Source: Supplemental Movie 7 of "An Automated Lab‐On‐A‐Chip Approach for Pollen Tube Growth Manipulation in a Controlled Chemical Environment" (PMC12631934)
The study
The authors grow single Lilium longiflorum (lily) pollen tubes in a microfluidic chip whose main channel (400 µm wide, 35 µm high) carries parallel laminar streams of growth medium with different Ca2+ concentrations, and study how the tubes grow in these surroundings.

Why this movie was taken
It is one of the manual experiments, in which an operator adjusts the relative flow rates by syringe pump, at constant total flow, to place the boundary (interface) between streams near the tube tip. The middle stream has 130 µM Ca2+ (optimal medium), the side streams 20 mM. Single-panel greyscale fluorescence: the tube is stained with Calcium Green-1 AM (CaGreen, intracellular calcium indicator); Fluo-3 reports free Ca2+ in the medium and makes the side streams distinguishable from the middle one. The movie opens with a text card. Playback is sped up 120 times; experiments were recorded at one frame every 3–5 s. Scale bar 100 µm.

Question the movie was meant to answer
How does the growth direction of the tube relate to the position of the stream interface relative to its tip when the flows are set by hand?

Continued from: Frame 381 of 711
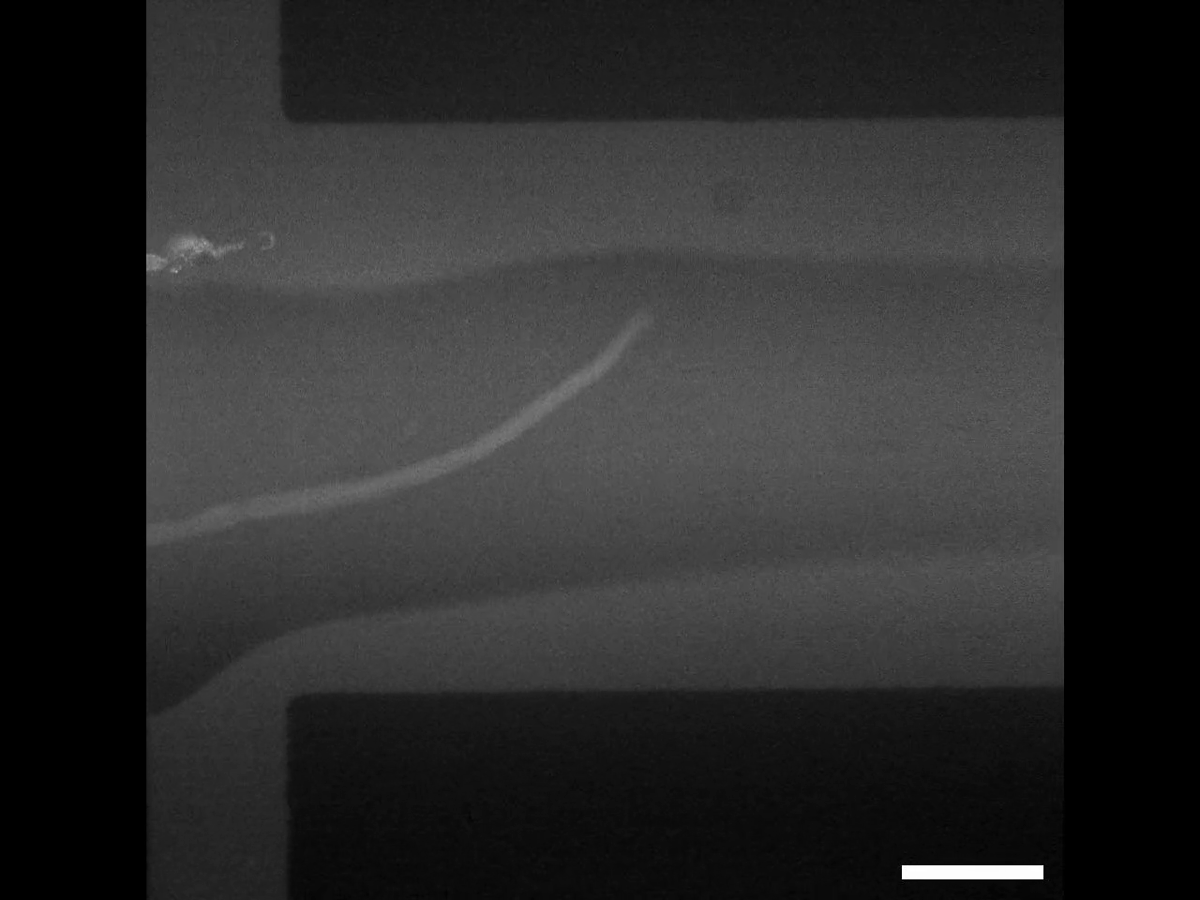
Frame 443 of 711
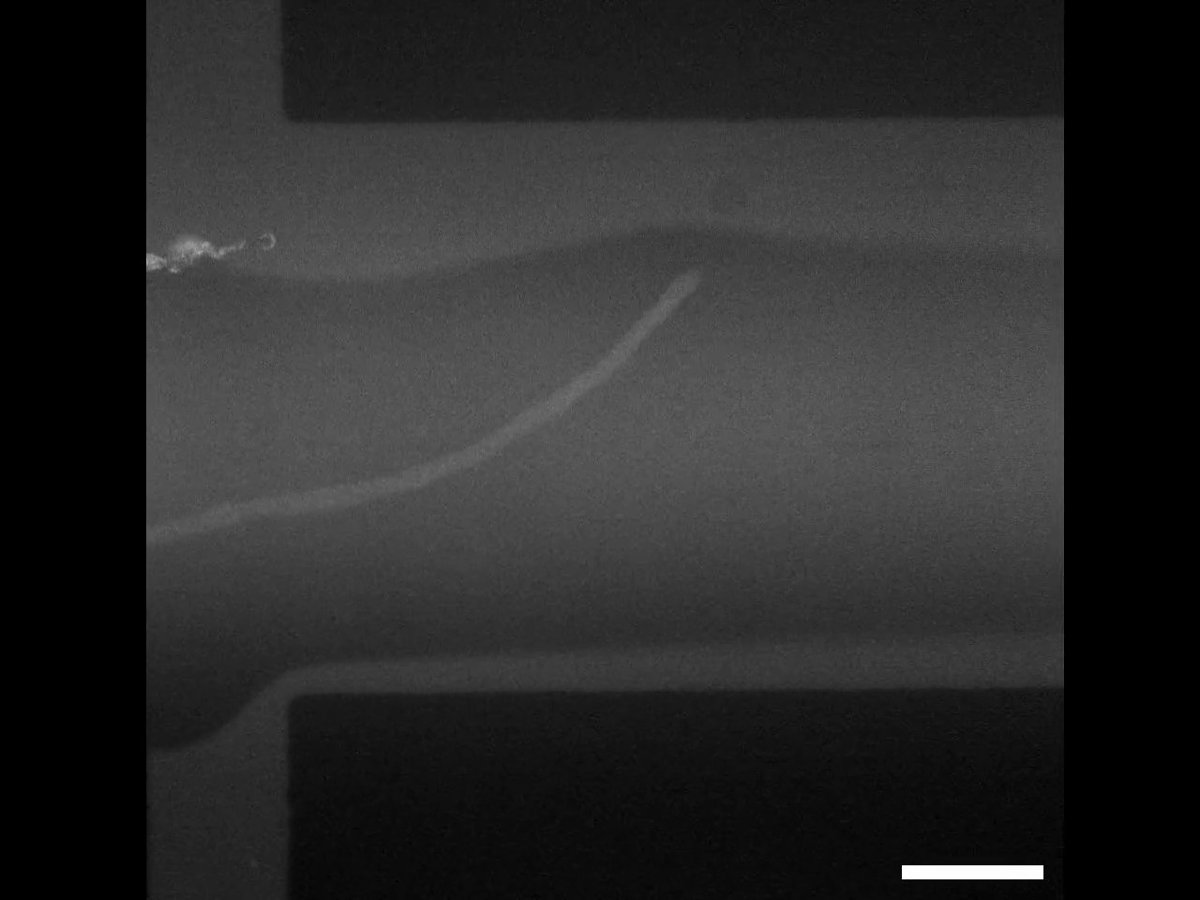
The tube keeps growing almost straight toward the high-Ca2+ stream and has not turned back. Its apex adds about 45 µm in roughly 4 min, about 11 µm/min on average, at a heading near 45–50°. That is at most slightly shallower than before, and part of the change is passive: within the first half minute the shifted streams push the near-tip shank about 5 µm toward mid-stream, where it stays. So flow can displace this tube, although its growth still carries it against that push.

The operator brought the 20 mM boundary to within about 23 µm of the dome. Over 2–3 min the gap narrowed further to about 13–16 µm, and the boundary was then withdrawn, leaving a gap near 30 µm. A comparably close approach preceded the first turn, so proximity alone does not predict prompt avoidance. Here the boundary lies nearly across the growth axis, so both sides of the dome may be challenged more evenly, giving little directional bias.

The boundary also arches around the tip. The tube probably deflects the shallow stream and carries a cushion of 130 µM medium ahead of it, which may soften exposure. Delayed turning remains possible, and Calcium Green-1 resolves no tip asymmetry.

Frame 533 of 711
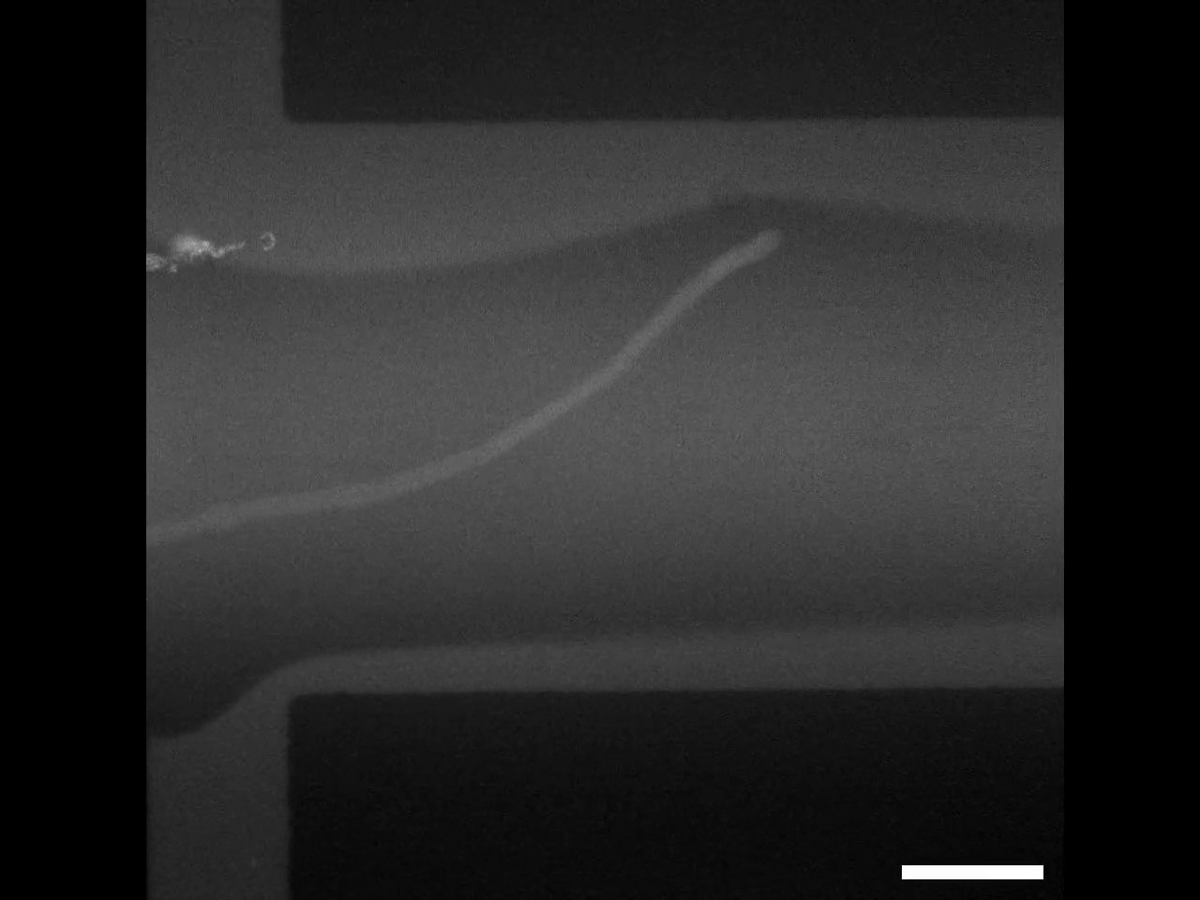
The tube now bends away from the high-Ca2+ stream it was approaching, without a lasting slowdown. Its apex adds about 63 µm in roughly 6 min, near 11 µm/min. It grows on at just over 40° at first, then the newest segment swings to about 25–30° over some 3 min and roughly holds there. The distal shank is also carried about 5–7 µm toward mid-stream, but this rotates it by only a degree or two. Most of the turn was therefore built at the apex, where secretion or wall yielding has probably shifted toward the middle-stream side.

This supports avoidance after a delay: the turn began several minutes after the boundary first came within 25 µm, so my earlier reading of no turning back was premature. It also reverses the sense of the first turn, when the near stream lay on the opposite side, which makes a fixed turning bias less likely. Wandering, or alignment with the flow, remains possible.

The tube still edges toward that stream, yet the gap stays near 25–35 µm: the boundary recedes slightly and its bulge travels with the tip, strengthening the idea of a 130 µM cushion. Calcium Green-1 shows no clear tip asymmetry.

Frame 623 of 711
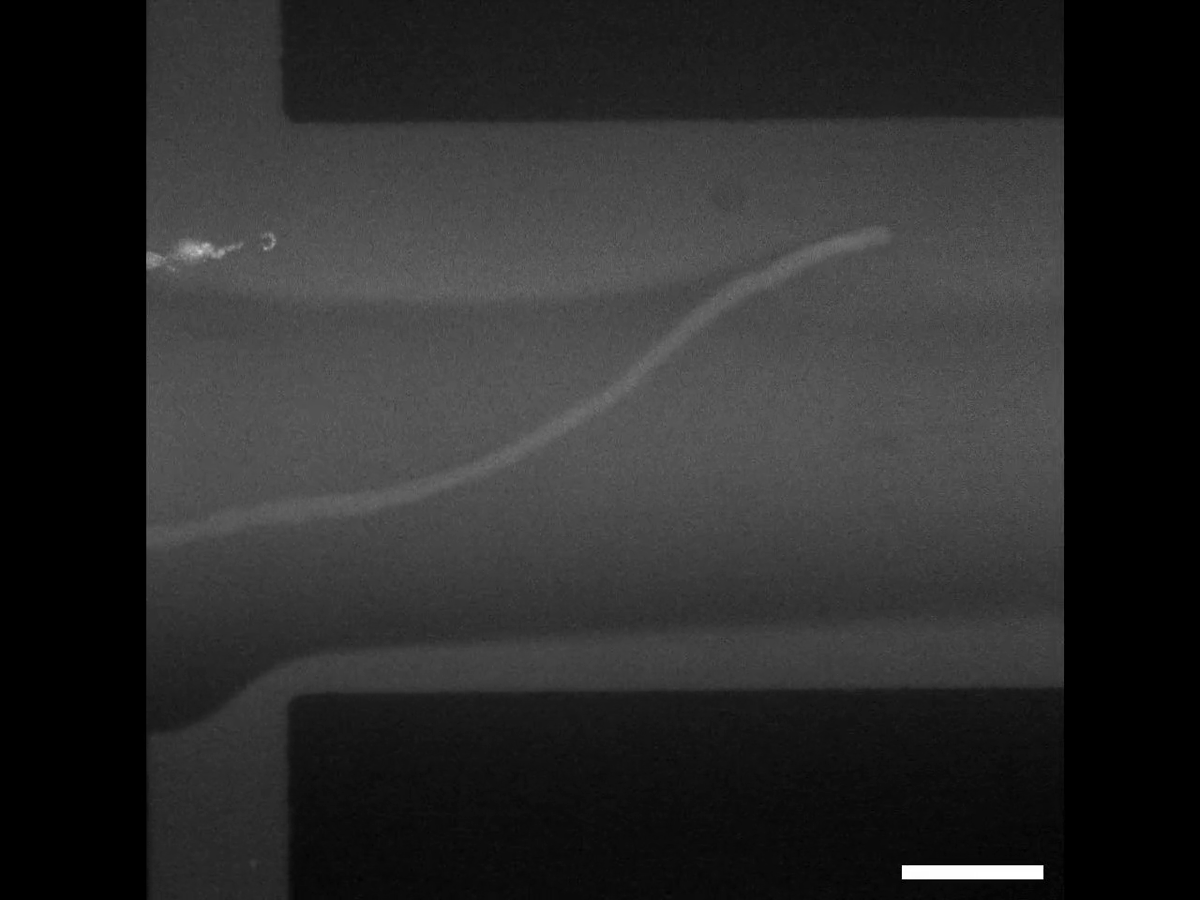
The tube has now lost its shelter: its dome and last 100 µm or so lie inside the 20 mM stream, the first time the boundary has crossed the tip. For about 4 min beforehand, the apex grew at roughly 12 µm/min, its heading easing only from about 25° to just under 20° although the gap shrank to about 15 µm. The reorientation was therefore too slow to steer it clear.

The operator then moved the boundary inward in two steps. In the first, the distal tube was carried toward mid-stream within about 8 s, the older shank shifting about 10 µm and the tip about as much; in the second, high-Ca2+ medium swept over it. As in the earlier stream shift, flow displaces this tube passively. It rotates the shank by only 2–3°, yet the flatter tip heading, now near 10°, cannot all be read as growth.

The apex is still extending, without bursting, but it seems to slow as soon as it is covered, from about 12 to near 5 µm/min, although half a minute of exposure is too short to be sure. Immersion now surrounds the dome, probably replacing a one-sided cue with general wall stiffening or altered Ca2+ entry. The distal tube looks brighter only as much as the Fluo-3 medium around it, so no rise in Calcium Green-1 signal is shown.

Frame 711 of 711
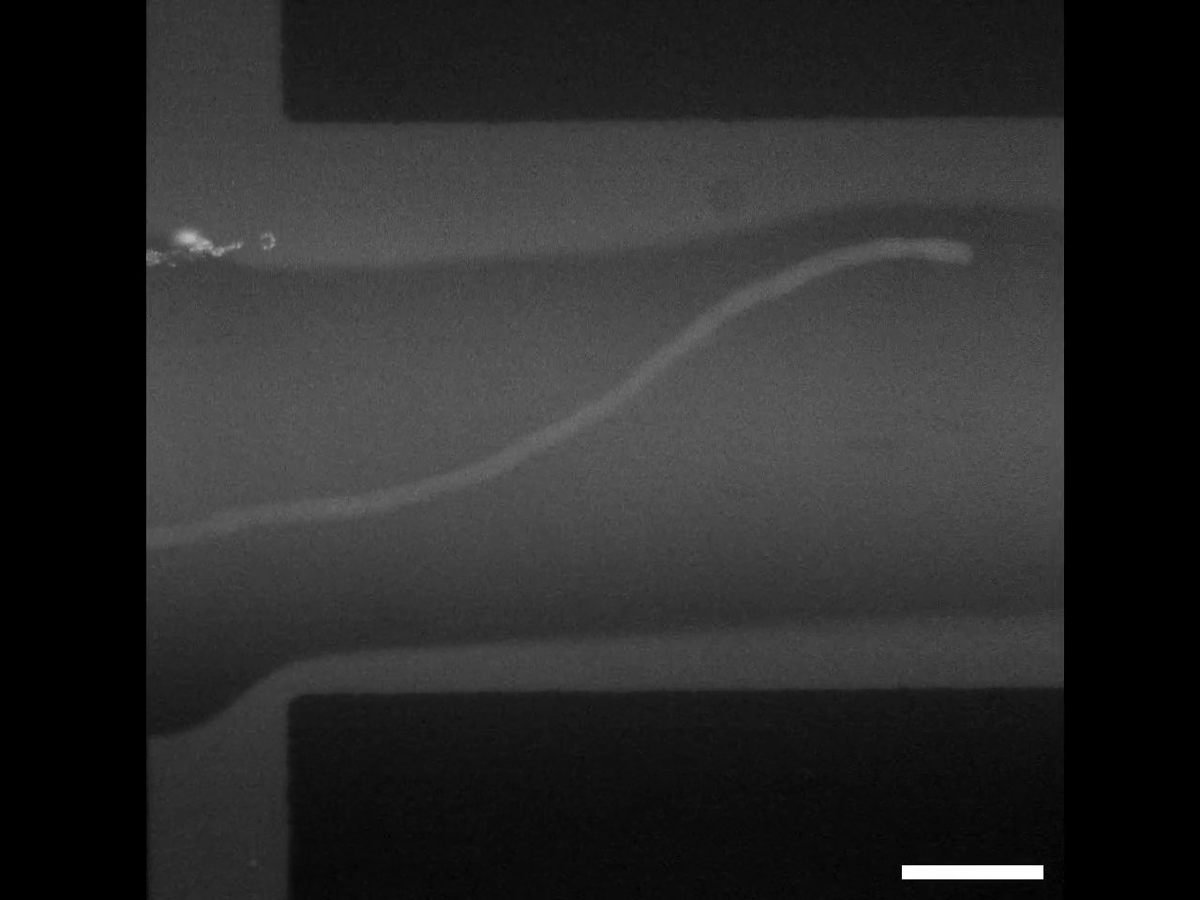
The tube survives its immersion and makes its clearest turn away from high Ca2+. The operator draws the 20 mM boundary back in stages, with high-Ca2+ medium lapping at the tip until the dome is clear in the 130 µM stream after about 2 min of exposure in all, that boundary close along one flank. Over about 6 min the apex adds roughly 60 µm. It advances at only 5–6 µm/min while covered or partly covered, then recovers to about 12 within a minute or so of release, suggesting mild, reversible inhibition, perhaps from wall stiffening or disturbed Ca2+ entry.

The newest segment swings from about 10° toward the boundary to roughly 10° away, widening the gap to 25–35 µm. The turn continues through both slow and recovered growth. The distal shank also drifts 5–10 µm toward mid-stream, so flow contributes, but the curved new segment was largely built by uneven apical growth. This supports delayed avoidance, though one tube cannot exclude wandering.

After release the distal tube stands out from the medium slightly more than just before immersion, but no more than it did several minutes earlier. This therefore gives no firm sign of a Ca2+ rise; focus or position in the light field could explain it.

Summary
The lily pollen tube elongates only at its apex. It turns when secretion or wall yielding becomes uneven across the dome, and each bend is then largely preserved in the older wall. Times are estimated from frame number at 4 s per frame, title card included. From about 4 to 41 min the tube grew at mostly 10–12 µm/min without arrest. After the first 20 mM boundary came within 10–15 µm for less than a minute, near 5.5 min, the tube turned away, reaching a heading just over 30° by 16 min. It grew nearly straight until 22 min, then turned further, to 50–55° by 25 min, toward the opposite high-Ca2+ stream. That boundary was brought close after 25 min, pushing the near-tip shank back by about 5 µm. The tube held 45–50° at 29.5 min, then bent away to about 25–30° by 35.5 min. At 40–41 min, flow carried the distal tube about 10 µm toward mid-stream and 20 mM medium covered the dome. Growth fell to 5–6 µm/min during about 2 min of exposure and recovered to about 12 on release; by 47 min the tube pointed about 10° away from the boundary.

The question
The movie answers partly. Turns away from the 20 mM stream followed close approach (10–15 µm, frames 61–241; 13–23 µm before the turn seen in frames 443–533) or brief immersion (frames 623–711). The tube turned away from boundaries on opposite flanks, which argues against a fixed turning bias and supports avoidance; a tube in the companion Supplemental Movie 6 likewise bends alternately away from either flank. Distance alone does not set heading: the tube held course for minutes with a boundary 13–33 µm away (frames 389–443), and turned toward a boundary about 70 µm off (frames 331–375). No threshold distance emerges. With one tube here, no equal-Ca2+ control and some passive displacement by flow, wandering and mechanical effects remain possible.

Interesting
1. The apex responds with variable delay and keeps turning after the boundary recedes. The first bend began within a minute or so of closest approach, from the flank; the second took about 4–5 min, with the boundary lying nearly across the growth axis. Exposure geometry and slow repolarisation of actin and secretion could explain this; the unprovoked turn near 25 min could be an after-effect or wandering. Confidence is moderate for the delays, low for their cause. Timed Ca2+ pulses from the side and from ahead, with actin and vesicle markers, plus equal-Ca2+ streams, would test it.

2. The boundary bulges around the tip and travels with it (frames 381–533). The tube probably carries a cushion of 130 µM medium that softens its exposure. Confidence is moderate. Flow modelling, tracer beads and a dead or non-growing tube would test it.

3. The dome survives roughly 2 min of full or partial immersion. Growth slows to 5–6 µm/min as soon as it is covered and recovers on release, which could mean reversible pectin stiffening or disturbed Ca2+ entry. The tube brightens no more than the surrounding medium, so a cytosolic Ca2+ change is not shown. Confidence is moderate to high for slowing, low for its cause. Repeated pulses with ratiometric Ca2+ imaging, wall-stiffness measurements and Mg2+ controls would separate these.

